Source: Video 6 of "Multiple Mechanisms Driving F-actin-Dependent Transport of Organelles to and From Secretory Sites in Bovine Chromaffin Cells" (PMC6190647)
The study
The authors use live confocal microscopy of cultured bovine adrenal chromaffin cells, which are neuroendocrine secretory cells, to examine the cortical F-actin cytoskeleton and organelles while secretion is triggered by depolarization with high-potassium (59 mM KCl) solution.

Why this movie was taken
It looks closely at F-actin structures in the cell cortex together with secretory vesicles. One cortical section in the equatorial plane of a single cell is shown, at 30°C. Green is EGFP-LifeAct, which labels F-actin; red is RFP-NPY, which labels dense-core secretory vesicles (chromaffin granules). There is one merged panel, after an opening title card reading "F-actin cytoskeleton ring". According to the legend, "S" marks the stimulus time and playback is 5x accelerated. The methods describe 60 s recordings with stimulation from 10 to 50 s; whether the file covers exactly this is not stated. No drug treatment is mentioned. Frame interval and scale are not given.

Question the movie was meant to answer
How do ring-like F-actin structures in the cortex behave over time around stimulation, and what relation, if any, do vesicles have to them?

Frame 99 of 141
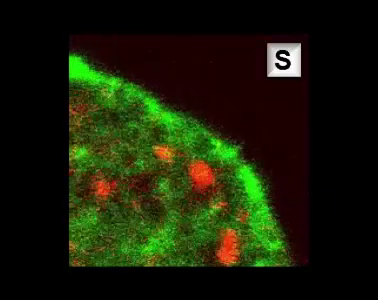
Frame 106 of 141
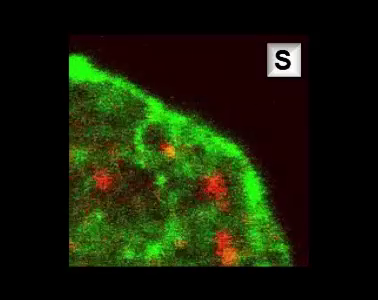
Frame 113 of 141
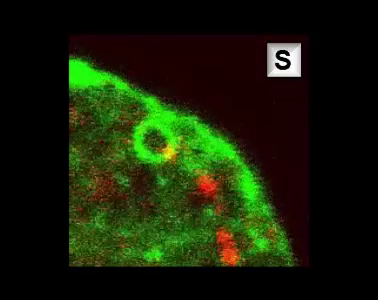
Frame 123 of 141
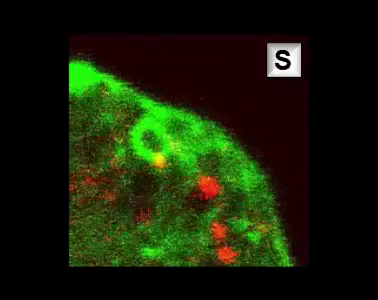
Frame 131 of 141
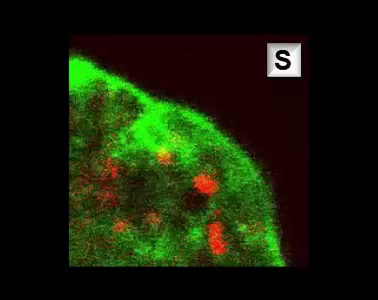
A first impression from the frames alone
A rimless cavity gains an actin coat that thickens inward until the lumen is filled. Frames: the cavity is visible without a rim at 98-102, has a thin arc by 106, is closed by 109, has a thick shell and smaller lumen at 113-125, and is nearly filled at 131. The outer outline changes little until late. This order differs from a hole opening in a pre-existing mesh and from a simple purse-string. Known: actin coats form on, and compress, large exocytic compartments in some secretory cells. Inference: a coat that nucleates on a membrane and grows inward as the compartment shrinks would fit. A spherical shell moving through the section could produce a similar sequence.

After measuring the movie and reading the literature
Actin shell forms around a cavity, then closes
In one stimulated gland cell, a dark bubble opens under the cell edge, stays bare for about seven seconds, gains an actin shell, and over the next half minute the hole inside the shell closes.

First, what could not be tested: there is no membrane dye, pore marker, z-stack or unclipped data, so cause and mechanism are open. The full sequence is clear in one of four shells seen.

When this chromaffin cell is depolarised, a small dark pocket opens beneath its cortex, touching a red granule, about five seconds after the stimulus mark (frame 97). By 100-103 it is a clear cavity, yet its border on the cell side is no brighter than the cytoplasm (85-92 against about 88). Actin rises along the border at 104, closes by about 108 and is bright by 113. The first reader's order, cavity first and coat second, holds.

The claim that the coat thickens inward needs care. From 113 to 130 the fitted hole shrinks from 12 to about 4 px while the outer edge also draws in, from 22 to 20. Because a small hole holds little volume, the outer outline hardly needs to move: the shell volume calculated from both radii is flat, although annulus area rises slightly. This suits a coat of fixed volume contracting onto a shrinking space. Growth from a fixed outer wall is only weakly excluded. An apparent outward growth at 104-113 is not trusted: half-maximum profiles lack it and a brightening fixed shell imitates it.

A finished shell drifting through focus should not show a bare cavity first, and in simulation it fades, whereas the real centre fills to full brightness. Simple brightening of a fixed shell would push the late outer edge outward, opposite to the data.

Shells recur in two of five other movies. Both holes in Movie 7 appear to shrink, under heavy clipping; the Movie 3 shell assembles late and stays open. None of these three shows a bare cavity first. Myosin light chain makes no clear ring in Movie 3. The granule's small red loss partly reverses and the control also dips, so release is not shown.

The source paper prints this same event as Additional Figure 2 and calls rings infrequent; the passages read give no measurement or stated order. In lung type II cells actin coats a fused vesicle 7.4 s after fusion, then contracts. In chromaffin cells, Lifeact rose at some fusion sites only after shrinkage had begun. What is left as new is one measured chromaffin example with the coat before closure. An impermeant dye in the bath with fast z-stacks would decide between fused granule, endocytic pocket and mesh hole.

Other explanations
1. Actin grows inward from a fixed outer wall, as first worded (0.17). For: thickness and area rise, outer edge varies little. Against: outer edge falls about 2 px after 113 and shell volume does not rise. Simulation separates this from contraction only weakly (outer 21.1 to 20.4 against 22.0 to 19.7; one noise draw, assumed blur).
2. A finished shell drifts axially (0.12). For: near-constant annulus area after 113. Against: a rimless cavity of similar size is seen first; a simulated drifting shell fades and its centre peaks near 145, the real centre reaches about 245. A shell coated on one side and rolling or drifting is not excluded for the assembly phase.
3. Brightening of a fixed shell under display clipping (0.10). For: it reproduces the apparent early growth on both sides (104-113) and can shrink a fitted hole from 14 to 5 px; may explain part of the Movie 7 result, where outer radius was not measured and clipping reaches 0.37-0.6. Against: after 113 it predicts a rising outer radius (to 23 px); the data fall 22 to 20.
4. Cytoskeletal cavity, the authors' framing: a hole in the mesh left by cortical retraction, later filled, no membrane (0.06). For: other dark pockets nearby without smooth rims. Against: a round even shell built after the hole exists.

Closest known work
PMC4359923 (opened, passages read), nearest: lung type II cells; actin coats fused lamellar bodies 7.4 s after fusion, then contracts over minutes, helped by myosin II, cofilin and alpha-actinin. Same order and similar lag (about 7 s from visible cavity to rim). Differs: cell type, proven fusion time, slower contraction.
PMC5013665 (opened, passages read): bovine chromaffin cells; omega-profiles of ~300 nm granules shrink; Lifeact rises in 41% (15 of 37) of shrink events, 1.9 s after shrinking begins; actin credited with tension; rings around NPY vesicles not consistently seen. Same cell; no resolved coat on a ~0.6-0.8 um cavity.
Left as new: one measured example in a chromaffin cell of a resolved actin coat appearing before the hole closes.
Found by search, not opened: PMC3388092, PMC6023832, PMC7348895, PMC8931529, PMC10761761.

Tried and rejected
Simulated axial drift, fixed-shell brightening with clipping, contraction at conserved volume and fixed-outer inward growth, all fitted with the same model: drift fails; brightening fails after 113 but explains the early fitted growth; the last two separate only weakly. My first reading that the shell is built on both sides at 104-113 is withdrawn for that reason. Annulus fits at 98-103 unstable, discarded. Myosin light chain on the Movie 3 ring: no clear ring. NPY release: ambiguous. Movie 3 radii noisy, no consistent shrinkage (3.1-5.2 px at 128-140), and early ones not used; Movie 7 lower hole fills only partly (core 185 of 243).

